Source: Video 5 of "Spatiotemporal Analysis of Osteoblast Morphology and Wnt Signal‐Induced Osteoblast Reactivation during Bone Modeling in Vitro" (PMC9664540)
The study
The authors culture primary calvarial osteoblasts from newborn CAG-EGFP mice, let them form bone nodules in a dish, and use live two-photon microscopy to follow cell shape and collagen matrix over time. They also test the effect of activating Wnt signalling in differentiated osteoblasts.

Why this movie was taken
It belongs to the long-term time-lapse experiment on differentiated osteoblasts in long-term culture, using BIO, a GSK3β inhibitor (1 µM) that activates Wnt signalling, with a vehicle group in the wider experiment. The text cites Videos 5 and 6 together, so it is not certain whether this one shows BIO or vehicle. Green is EGFP, which marks the cells. The collagen signal (second harmonic generation) is not evident in the frame checked. After a title card, the movie shows a 3D rendering in a white box; in the last frame it is seen from the side, z up and y across. The printed clock gives hours and reads 58.8 h in the last frame. Long movies in this study were taken every 30 to 60 min. No scale bar is visible.

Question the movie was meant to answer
Does the shape of the osteoblasts change over about two and a half days in this experiment, and if so, how, when and where?

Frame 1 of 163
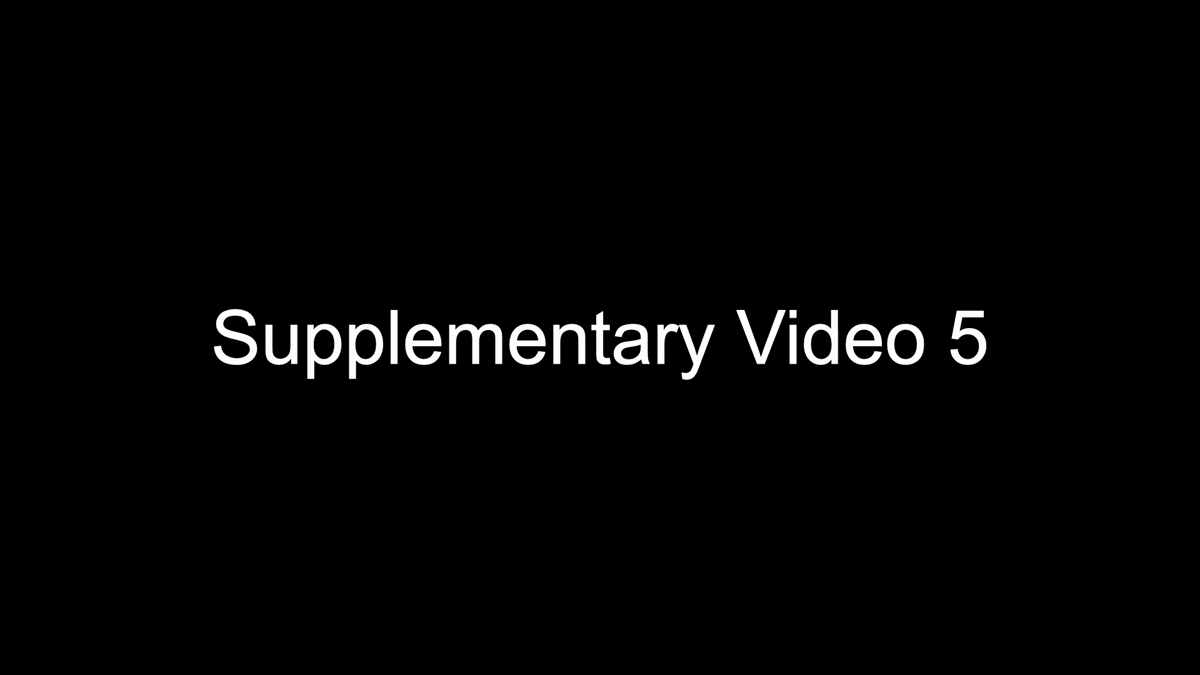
The system is a culture of primary osteoblasts from newborn mouse skull bone, which pile up into bone nodules while they secrete and mineralise a collagen I-rich matrix. The cells carry CAG-EGFP, a broadly active transgene, so EGFP should fill the cytoplasm and report cell body and process shape rather than differentiation or Wnt activity. In bone generally, matrix-forming osteoblasts are plump or cuboidal; some later become embedded and grow dendritic processes as osteocytes, while others flatten into lining cells or die.

The experiment asks whether already differentiated cells still change shape over about two and a half days. BIO blocks GSK3β, which normally marks β-catenin for destruction, so β-catenin should accumulate and drive Wnt target genes. Because β-catenin also links cadherins to actin, and GSK3β influences microtubules, shape could change through transcription, adhesion or the cytoskeleton. Whether this culture received BIO or vehicle is uncertain, so no change can yet be assigned to Wnt.

The opening frame is only the title card and shows no cells, so the starting state is unknown. The first rendered volume must supply the baseline: cell height, spread, processes and packing within the nodule.

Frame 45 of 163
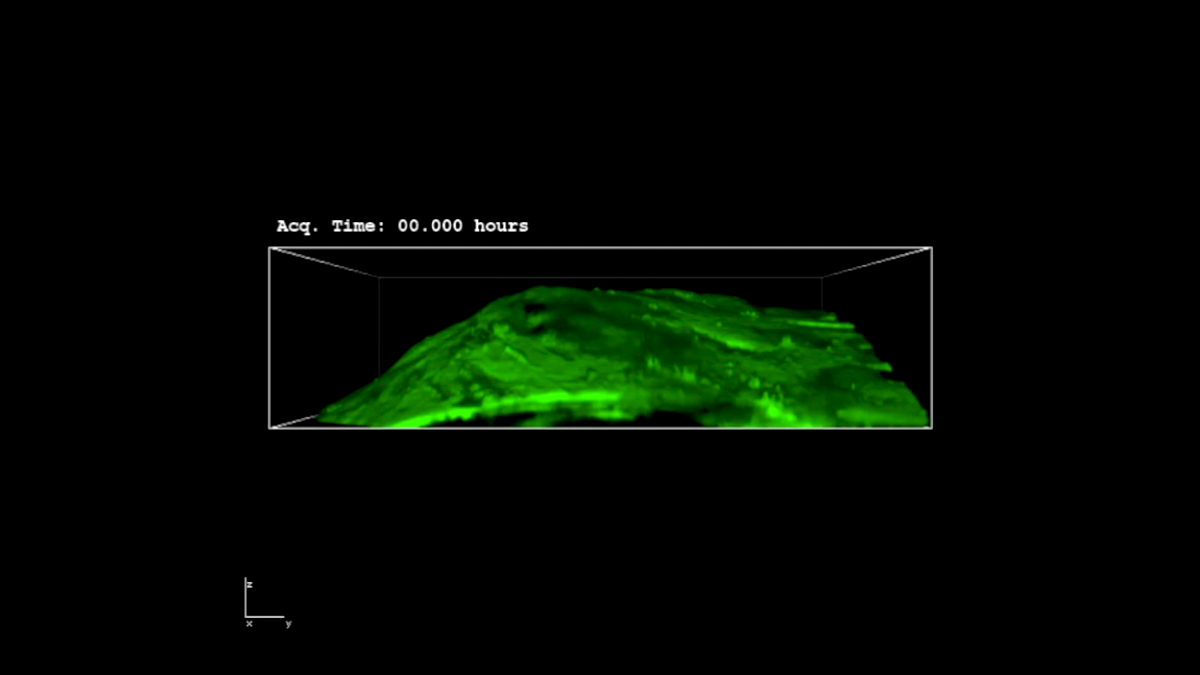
At time zero the osteoblasts already form a three-dimensional bone nodule: an almost continuous EGFP-filled cell layer drapes over a broad dome. Most surface cells look flat, elongated and closely packed, lying along the slope, as expected if they adhere to one another and to a shared matrix. Just below the summit the cover is incomplete, with two small dark pits where cells are thin or absent. Where the edge of the volume cuts the dome, the layer appears as a thin, bright arched band above a mostly dark space. That space is probably collagen-rich, perhaps mineralised matrix made by these cells, but collagen is not shown, and light lost in dense tissue could also hide deeper cells.

Short upright EGFP-positive projections stand out low on the dome. They could be rounded cells, processes or debris, stretched vertically by the optics.

The clock reads 0 h, so this is the baseline, not a response. Later flattening, rounding, thickening or opening of gaps in this layer can be judged against it.

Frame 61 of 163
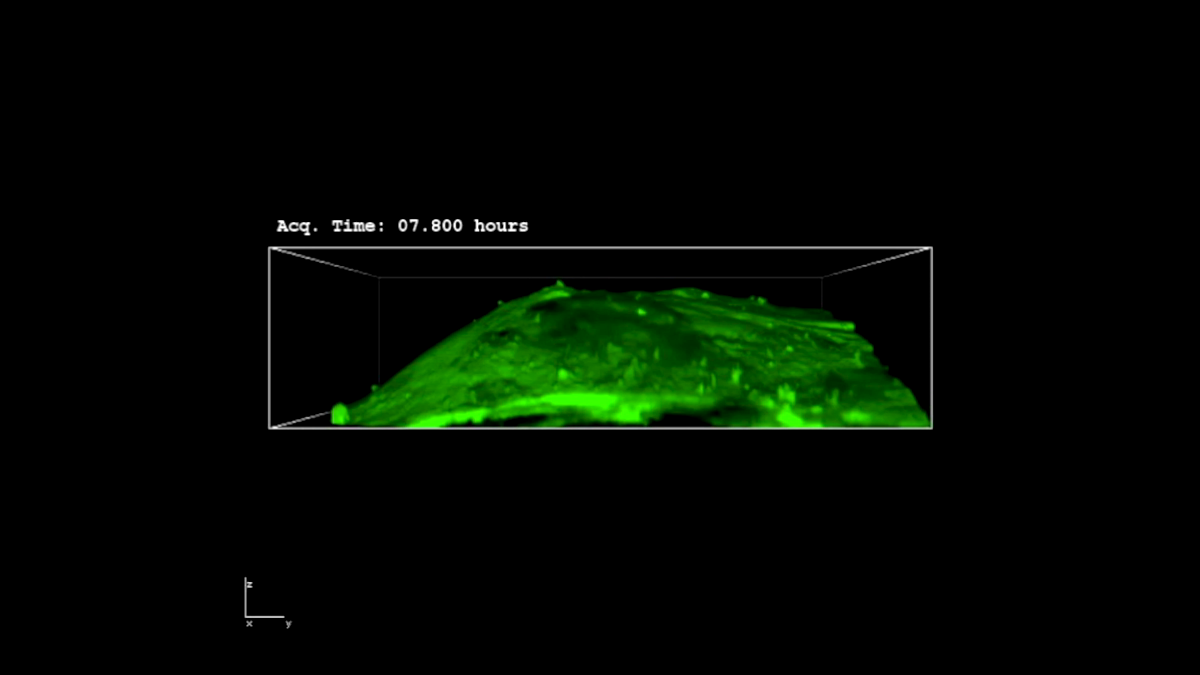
Over the first 7.8 h the nodule keeps its dome, so its matrix and cell mass are holding together, while the cells covering it rearrange. The flank beside the summit loses its uneven relief and becomes a smoother, straighter slope, gradually and most clearly after about 3.6 h. Surface cells probably slide and spread over one another, pulling the sheet taut through actomyosin and cell-cell adhesion; slight settling of the tissue could look similar.

Small, bright EGFP-positive bodies now dot more of this flank and the summit, and their pattern differs between time points. Such turnover argues against fixed debris and fits mobile, rounding or blebbing cells. A much larger rounded body lies on the mid-flank at 7.2 h, and one of similar width sits at the foot of the dome at 7.8 h. If they are the same body, it crossed about six of its own widths in about an hour. Crawling is far slower: late osteoblasts and preosteocytes in early bone-forming cultures averaged 4.8 µm/h (PMC6759523). It was therefore probably a loose rounded cell or debris carried over the surface.

Most of the sheet stays flat and continuous, so there is no culture-wide shape change yet.

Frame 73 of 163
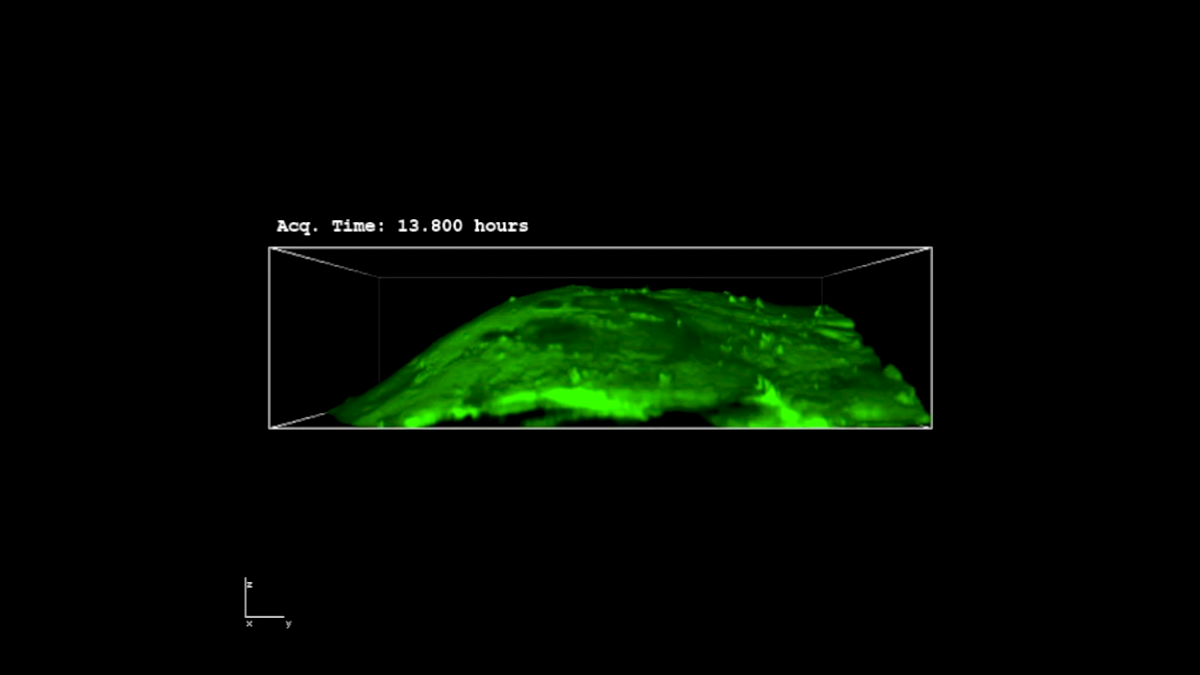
The nodule holds its shape while a loose body moves over its surface and the cell cover begins to show lasting dim areas. The body at the foot stands taller at 9.0 h; at 10.2 h a body of similar width is upslope on the lower flank, and by 10.8 h it is gone. Its moves toward and away from the foot argue against a foot cell rounding up in place. It was probably a lightly attached or floating rounded cell, or debris; no division is visible.

The pointed summit of 7.8 h was a bright cell or body perched there, gone by 9.0 h, and the flank's slope otherwise changes little, so the sheet neither bulges nor collapses. The margin at the foot does not spread steadily. At 12.0 h an elongated cell or bundle stands out along the slope, showing that cells here remain stretched rather than cuboidal.

A small dim gap, distinct since 7.8 h, stays open on this flank, and beside it a larger dim patch below the summit is sharply outlined from about 13 h. Cells there have probably thinned or drawn apart. Low on the opposite side, a bright peak like that at 7.2 h falls and has risen again by 13.8 h, so it marks fluctuating relief rather than steady piling up. Shape change is still local.

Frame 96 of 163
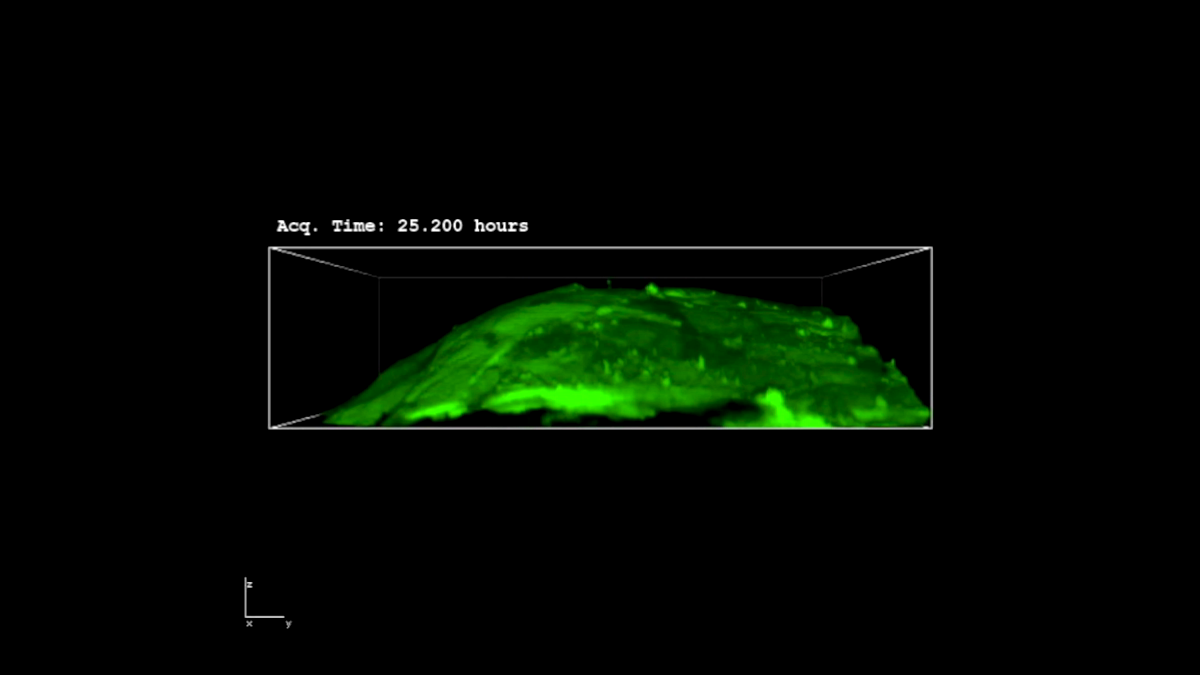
Between about 21 and 25 h the osteoblast layer on one flank reorganises from a fairly even sheet into long ridges and furrows. Streaks running down the slope are faint at 21.0 h, clearer at 23.4 h and distinct by 25.2 h, when the flank's outline has also become less smoothly convex. Neighbouring cells have probably elongated and aligned into bundles, with actomyosin tension passing through cadherin contacts and matrix adhesions. The sheet could instead be buckling over the matrix as it settles; without collagen signal or cell outlines these are hard to separate.

The dome and the larger dim patch below its summit persist, so this is remodelling of the covering layer rather than collapse. The small gap on the ridged flank almost disappears at 23.4–24.0 h and is faintly visible again at 25.2 h, so cells can cover it and expose it within hours. Rounded bodies keep turning over: one on the near flank at 16.2 h is gone by 16.8 h, and a larger one at the opposite foot at 18.0 h is gone by 19.2 h, fitting loose or detaching cells, or drifting debris. Whether BIO drives any of this remains unknown.

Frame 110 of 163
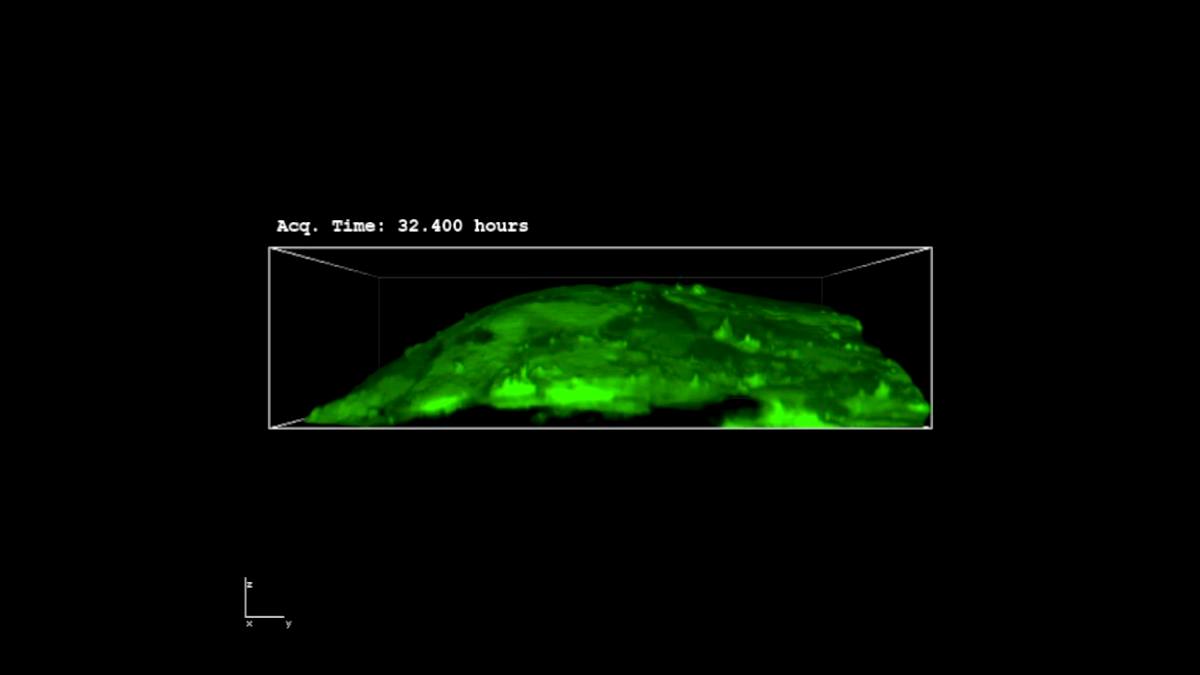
The osteoblast layer keeps remodelling without settling into a new shape. The long ridges on the flank soften after 25.2 h and are largely gone by 28.8 h, so the alignment I described was temporary, which fits shifting tension or cell rearrangement better than lasting bundle formation. The small gap on that flank persists and becomes larger and darker by 32.4 h, where neighbouring cells have probably thinned or drawn apart.

The clearest change comes late. The bright band of cells low at the cut edge, already notched near the foot, is otherwise continuous until 30.0 h; it splits again at 31.2 h, and by 32.4 h the separated part carries a cluster of upright projections. Cells there are probably retracting, rounding or blebbing as contacts loosen; loose cells landing on top could look similar. Meanwhile the larger dim patch above is partly covered, perhaps by spreading cells, and the thin margin at the foot reaches slightly outward. The dome itself holds, so cell shape changes remain local.

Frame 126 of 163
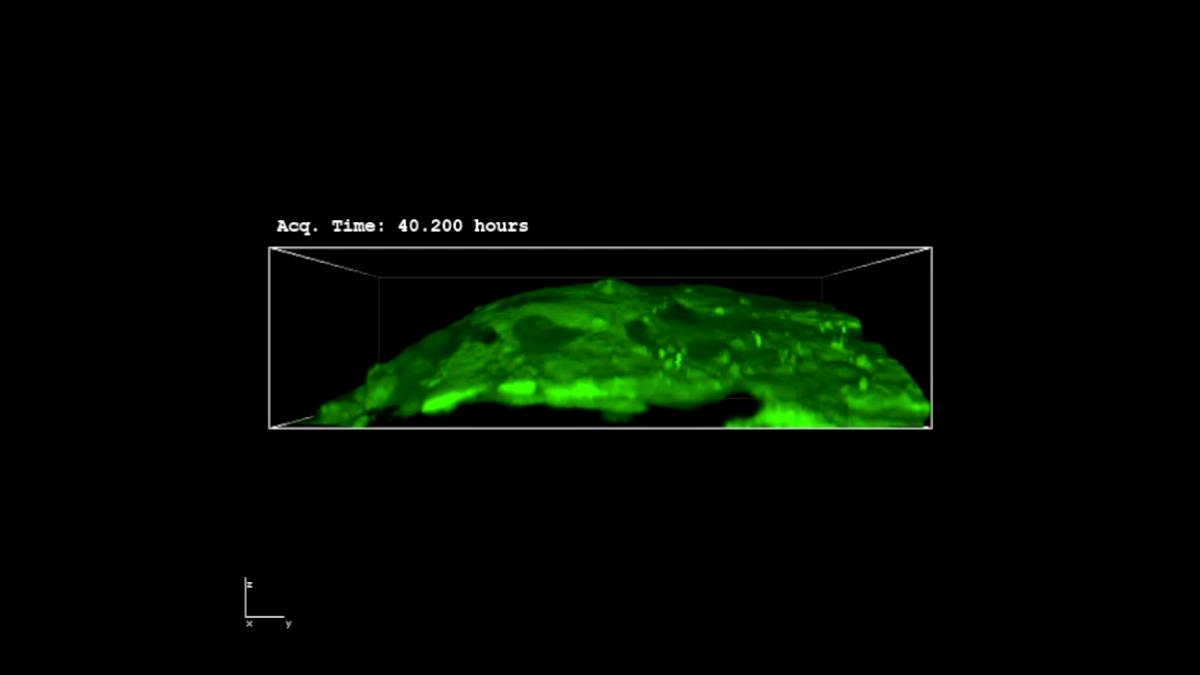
The osteoblast layer keeps redistributing its cover, and cells at one foot of the nodule become rounded lobes. The larger dim patch below the summit, nearly covered at 33.6 h with only small dim spots left, opens again into a smooth-edged oval by 37.2–37.8 h in the same place as before and lasts to 40.2 h. The cells that spread over it have probably drawn back or thinned, exposing matrix or dimmer cells beneath; loss of a cell is also possible. The small gap on the near flank stays open and darkens by 40.2 h, and a separate round gap is distinct toward the opposite flank.

From about 36 h the smooth layer at the foot swells into bright, compact lobes, and by 39.6–40.2 h a dark cleft separates them. This fits cells rounding and losing contact with one another. The outer margin fluctuates but reaches about as far as at 33.6 h, so a net retraction is not shown.

The upright projections on the bright band subside by 40.2 h, so they were transient. A large body near the summit at 35.4–36.0 h lies closer to the summit at 36.6 h and is gone by 37.2 h, as a loose cell would behave. A cluster of small bright fragments at 40.2 h, beside the round gap, could be blebs or a dying cell.

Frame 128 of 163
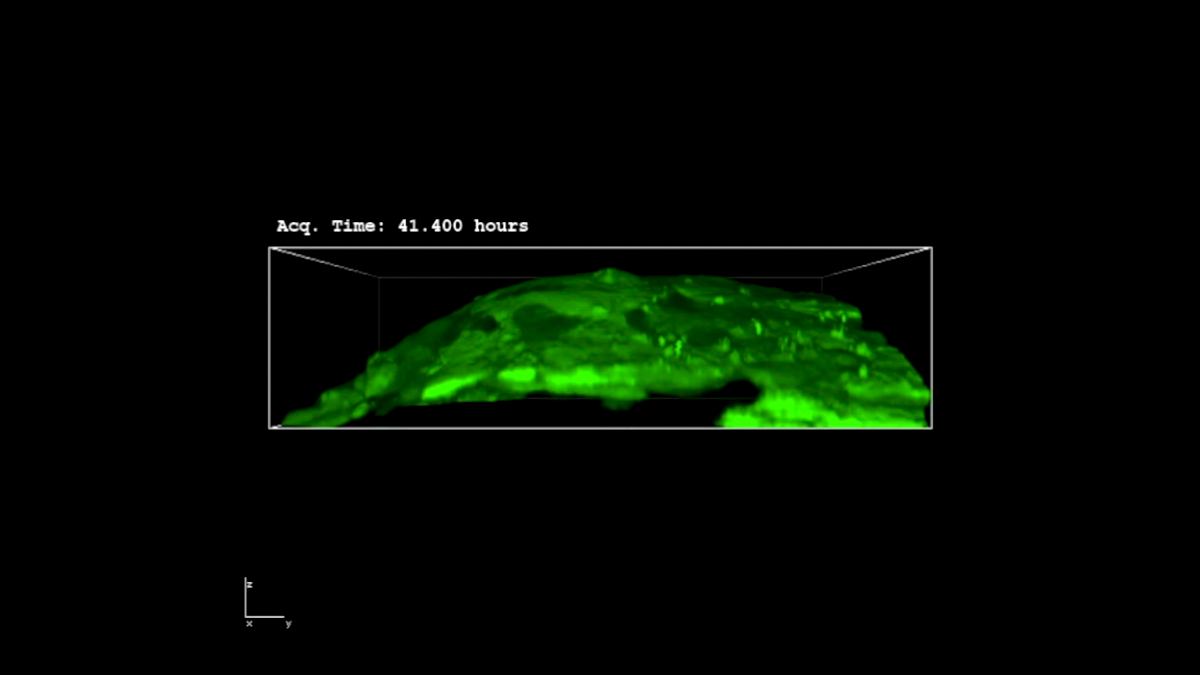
The osteoblasts show no clear shape change between 40.2 and 41.4 h. The summit, bright cell band, gaps and surface bodies all sit higher by about the same amount at 41.4 h, with their pattern intact, after no visible difference at 40.8 h. A rigid shift of the whole nodule in one step fits refocusing or stage movement, not growth or contraction of the cell layer. Once the shift is allowed for, the cells match far more closely than in any other pair of successive volumes. The two volumes were therefore probably taken close together, and this is weak evidence that the cells paused.

The shift brings deeper tissue into the volume: the EGFP-positive foot now continues further outward along the substrate, and the opposite bright mass looks taller. How far the foot appears to reach therefore depends partly on the depth imaged, so small advances or retreats of its margin cannot be read as spreading or retraction.

The gaps in the layer are unaffected, so they are real features of the cover. The bright fragments beside the round gap also keep their arrangement, but if little time passed this does not separate blebs from the remnants of a dying cell.

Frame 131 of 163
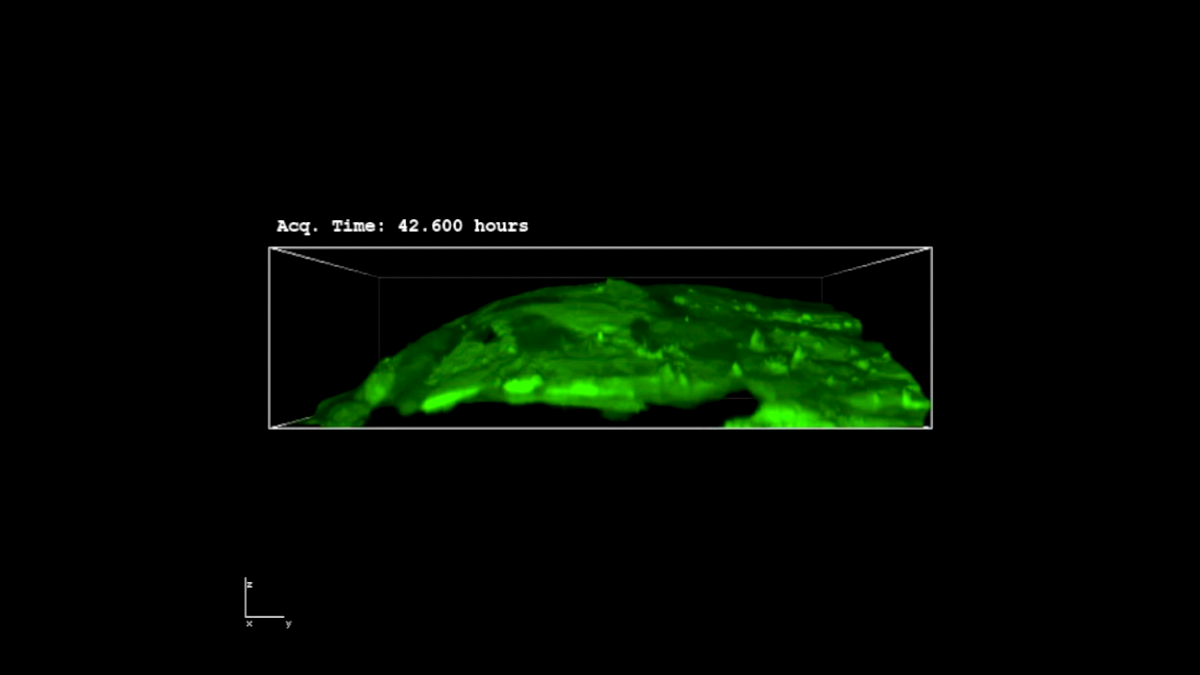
The osteoblasts reshape the surface of one flank while the nodule keeps its dome. The small bright fragments beside the round gap toward the opposite flank have gone by 42.6 h, and a low, jagged EGFP-positive ridge now runs along the gap's lower edge, although the gap itself is hardly smaller. Neighbouring cells have probably raised ruffled margins there, or a rounded, blebbing cell has flattened again. Loss of loose fragments that exposed the cells beneath is also possible. Farther down that flank, scattered bright bodies give way to fewer pointed projections, so cell rounding or protrusion continues there.

Nothing visibly changes between 41.4 and 42.0 h, probably because the same volume is shown twice, so the change is timed only to within about 1.2 h.

The summit, band and foot all sit lower together, reversing the earlier rigid shift; the foot's shortening is therefore not evidence of retraction. The larger dim patch below the summit and the small gap on the near flank both persist.

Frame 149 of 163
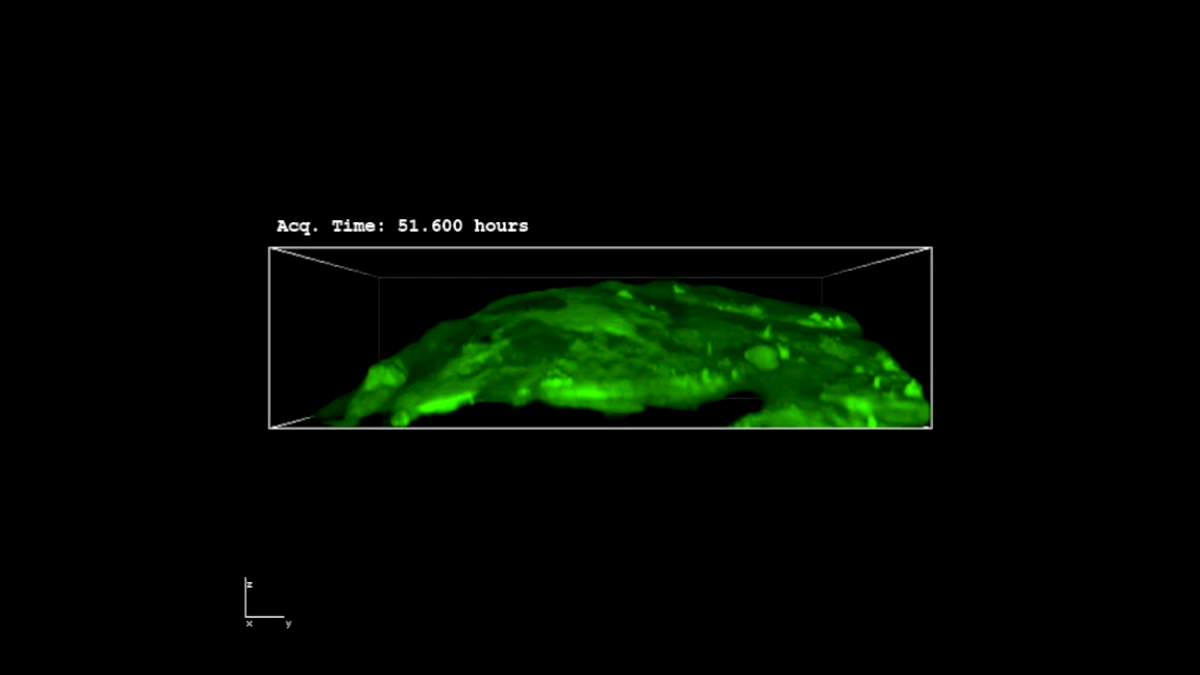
Osteoblasts along the cut edge now change shape cell by cell, with very different behaviour side by side. One compact, bright cell or cluster in the band becomes lumpy by 45.6 h, stands up in fragments over the next stretch of band at 49.8 h, and has largely dimmed from 50.4 h, leaving a weakly fluorescent stretch. This fits rounding, blebbing and probably death with loss of EGFP, though detachment or movement onto neighbouring cells is possible. Its elongated neighbour barely changes, which argues against a focus or brightness artefact.

Near the foot, a short knobbed extension appears by 44.4 h and persists, probably a cell reaching toward the substrate. Just above it, another cell or group becomes brighter and more angular, as if contracting or thickening.

The gaps behave differently. The round one toward the opposite flank shrinks to a crescent by 44.4 h and is no longer distinct at 45.6 h, so neighbours have probably closed over it. The small one on the near flank has a nearly black core through 50.4 h, then narrows to a slit at 51.6 h. A bright oval body appears on the opposite flank at 50.4 h and is larger at 51.6 h; its fate is unknown. The dome persists, so remodelling remains local.

